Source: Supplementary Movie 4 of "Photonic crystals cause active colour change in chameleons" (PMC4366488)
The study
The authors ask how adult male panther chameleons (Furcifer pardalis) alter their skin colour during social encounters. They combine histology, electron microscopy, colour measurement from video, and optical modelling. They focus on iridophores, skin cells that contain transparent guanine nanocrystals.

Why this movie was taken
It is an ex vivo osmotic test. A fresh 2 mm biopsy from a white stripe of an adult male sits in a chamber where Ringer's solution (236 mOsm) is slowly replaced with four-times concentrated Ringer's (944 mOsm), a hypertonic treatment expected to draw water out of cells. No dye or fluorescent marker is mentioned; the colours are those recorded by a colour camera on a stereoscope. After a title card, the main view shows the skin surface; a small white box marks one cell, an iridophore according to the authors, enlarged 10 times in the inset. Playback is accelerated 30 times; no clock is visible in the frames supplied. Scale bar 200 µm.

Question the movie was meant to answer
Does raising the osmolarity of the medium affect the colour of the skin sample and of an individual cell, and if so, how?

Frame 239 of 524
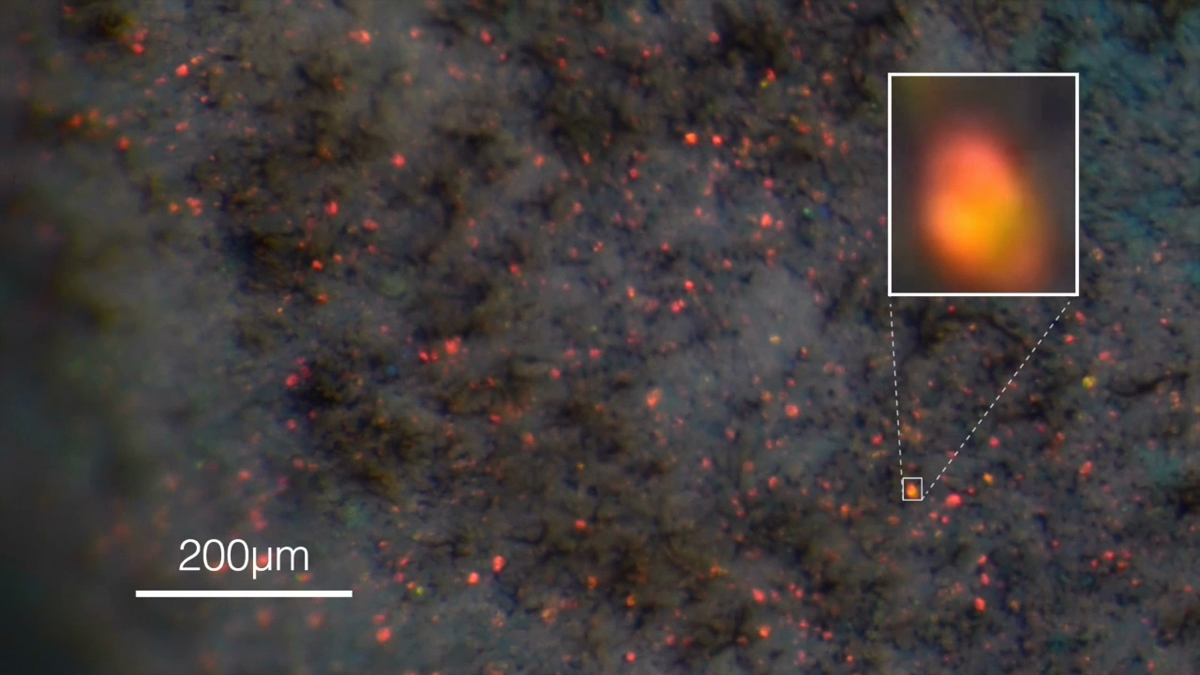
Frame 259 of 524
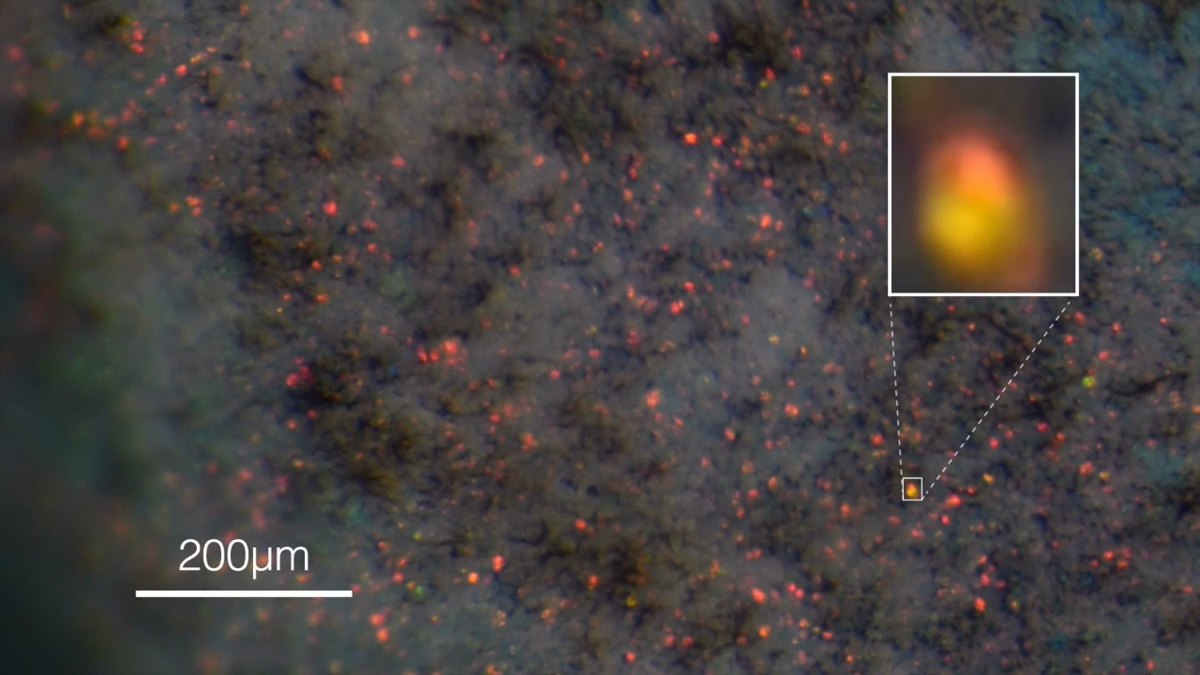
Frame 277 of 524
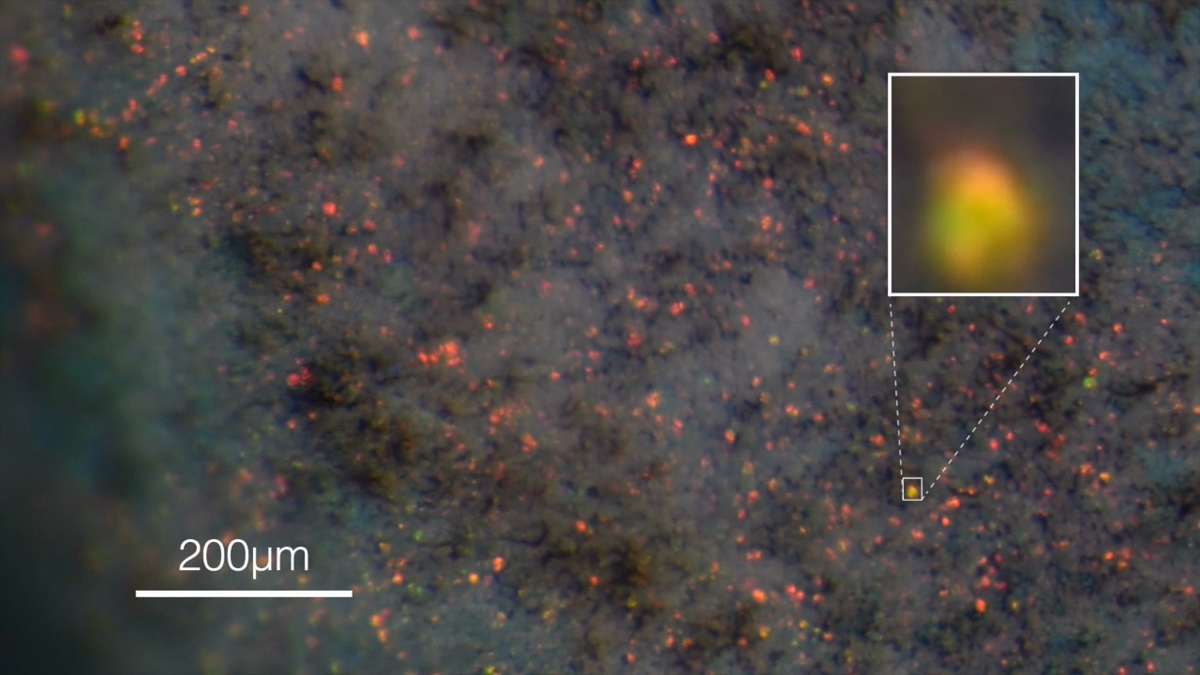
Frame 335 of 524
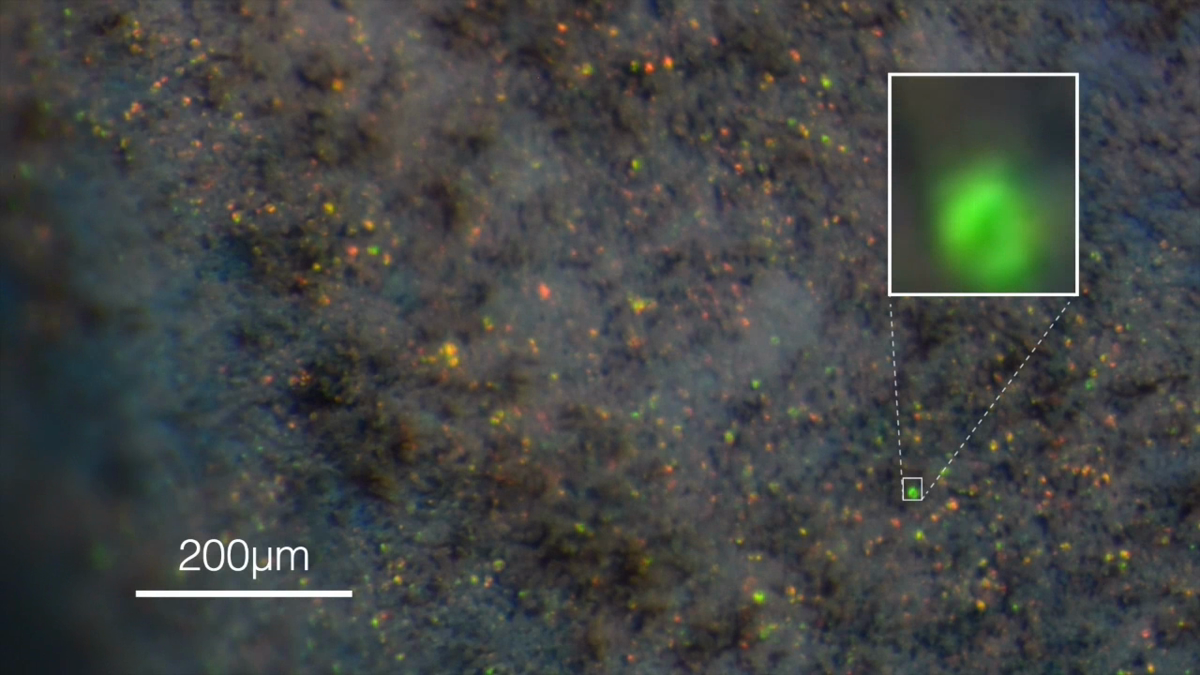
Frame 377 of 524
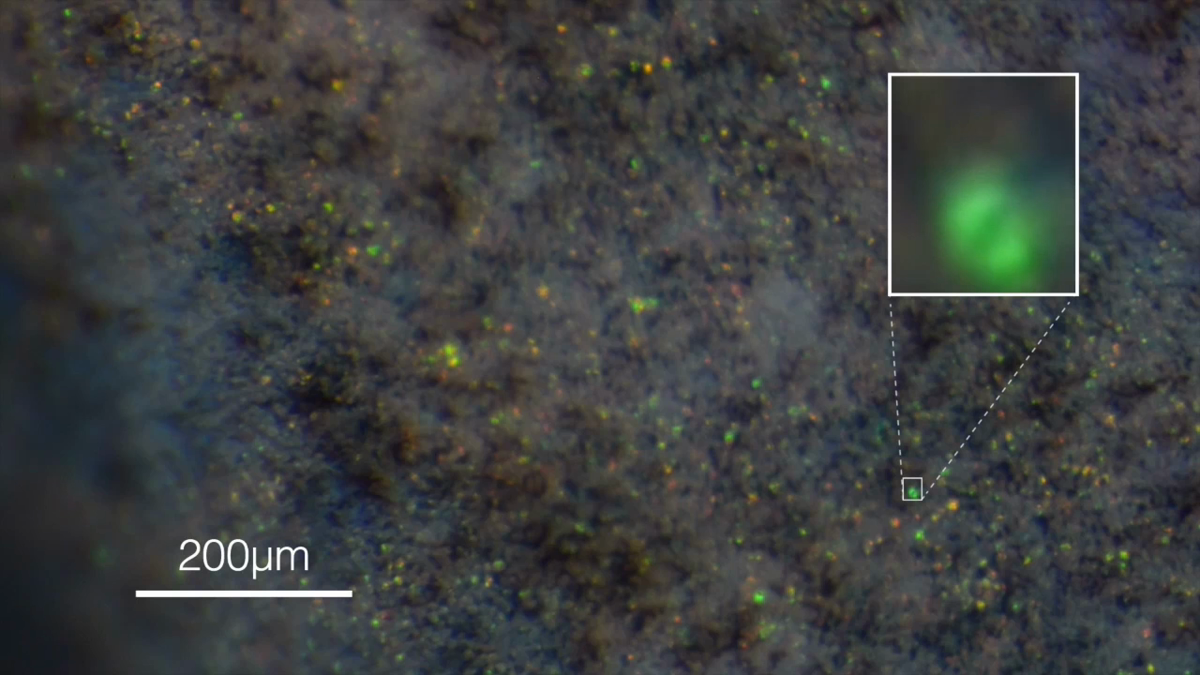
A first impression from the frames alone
The two ends of the iridophore appear to swap rank: the reddest end early sits where the bluest lobe appears late. Seen: from frame 239 to 285 the cap at one end is the longest-wavelength part of the cell (red-orange, then orange) and the opposite part is yellow to green. The cell is nearly uniform green around 315-344. From about 374 the lobe on the former cap's side becomes the paler, bluer one, reaching cyan by 493-523, while the opposite lobe stays greener. Inference: if both ends simply kept their starting offset and shrank by the same fraction, the cap should still lag. A crossing would mean one domain compresses more per unit of water lost, for example because of different crystal packing or attachment to the cytoskeleton or membrane. The main alternative is that the cap dims and disappears between 259 and 300, so the late leading lobe is really the former yellow middle, or part of an adjoining cell. The earlier notes describe a lag between lobes but not this reversal.

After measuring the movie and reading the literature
Cell's end-to-end colour swap: inflated by camera shift
In the one chameleon skin cell enlarged in the movie, the end that starts reddest does look bluest at the end, but the blue image sits above the green across the whole recording, and this accounts for roughly half to all of the swap depending on how it is corrected.

The test needed to show unequal compression came out undecided: after correcting the camera's colour channels, the sign of the late difference between the two ends depends on which correction is used. It is also a single cell.

When salty medium draws water from chameleon skin, the guanine lattice in iridophores tightens and reflection moves from red through green to blue. The first reader saw one end of the enlarged cell go from reddest to bluest. In raw pixels that is so. With the movie registered on surrounding skin, which slides about 2.4 pixels, the cap goes from 12 to 179 degrees of hue and the lower-left from 38 to 141 between frames 250 and 500, crossing near frames 324-370. The cap does not vanish, which disfavours the first reader's own alternative.

But blue lies above green in 272 of 289 other spots, by a median of 1.1 pixels, and skin texture agrees. One pixel is ten inset pixels; lobes are roughly 50-70 apart. The shift makes the top of a green-cyan cell look bluer, and 32-33 of 45 other late blue-green spots do show a bluer top, with a median near +14 degrees. The target's +19 is ordinary among them: 19 of 45 are at least as large.

How much remains is uncertain. A 1.1-pixel correction makes the cap's lead over the lower-left 0 and over the lower-right 4 degrees, but tips the median field spot to -10, so it may overcorrect. A 0.6-pixel correction neutralises the field and leaves the cap 10-18 degrees bluer, down from 22-37; 13 of 45 other spots then differ as much. The area below the cap also stays 6-13 degrees bluer than the lower-right lobe under local correction. These speak for a possible small real reversal. The early lag survives correction.

So: seen, an early lag that closes, and a late swap of which the channel shift explains half or more. Untested: the optical origin of the shift, whether the lobes belong to one cell, and any difference in packing or attachment. Hue rank also changes between separate spots (uncorrected).

The paper plots one trace for this cell; its Fig. 2c thumbnails contain the pattern unremarked, Supplementary Fig. 1c shows only the layer turned blue, and its uniform-lattice simulation shows no swap among L, K and W in frames viewed. The nearest other paper opened, on Phelsuma geckos, reports green-to-blue shifts on compression or dehydration at skin level in the passages read. I give a real reversal about 20%.

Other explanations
1) Cap dims and the late lobe is the former yellow middle. Against: the cap outline moves with the tissue and the late bluest area overlies the cap region. About 5%.
2) Spill from the blue patch at upper right. Against as sole cause: patch B about 70 versus upper lobe about 130, and blue falls monotonically away from the cell. For: fully subtracting the patch from the cap only would bring it to 121 deg, below the others (139-141); that subtraction is extreme. A lower-right plus neighbour fit leaves about 20% residual, before channel correction. A minor contributor.
3) Real reversal between parts of one cell. For: 10-18 deg remains at the 0.6 px correction; the area below the cap stays 6-13 deg bluer than the lower-right lobe at the local spot correction. Against: sign depends on correction for three of four cap comparisons; 13 of 45 other spots show an equal top-bottom difference at 0.6 px, so the target is not exceptional. About 20-25%.
4) Two touching or stacked cells. For: dark gap between lobes from about frame 325; separate spots change hue rank over time (1,473 of 6,679 well-separated pairs; 13 of 85 near pairs, a check, not channel-corrected, so upper estimates). Not excluded; could also underlie 3.
5) Red clipping. Early lower-left and upper points approach 255, but the early gradient persists at frames 277-285 when unclipped.

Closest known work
PMC4366488 (opened): same cell and treatment, whole-cell red-green-blue shift; no subcellular rank or channel offset in the passages read. PMC4021644 (opened at keyword passages): Phelsuma gecko skin stripped of yellow pigment turns from structural green to dark blue under mechanical pressure or dehydration; same principle of closer crystal layers, but in the passages read at skin level, in multilayers, with no within-cell comparison. What would be left as new is only a corrected within-cell reversal, which is not established here. Seven searches listed no such reversal.

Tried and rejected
Chained drift underestimated motion and was replaced by direct registration to frame 301. Spill unmixing preceded the channel check. The first end-to-end test on other spots spoke against a field-wide blue top: late median +1.7 deg, n=39; but it mixed yellow with green spots, and the target failed as positive control (-3, +17), its point being misplaced. Restricted to blue-green spots and centred on the green peak, the test recovers the target (+19) and gives +14 to +15 for 45 others; yellow-green spots give +0.2 (21 of 42 top bluer), as expected if little blue light is present. My first wording, that correction removes most of the reversal, is narrowed because of a check. A visual second example was not quantified. First script failed.

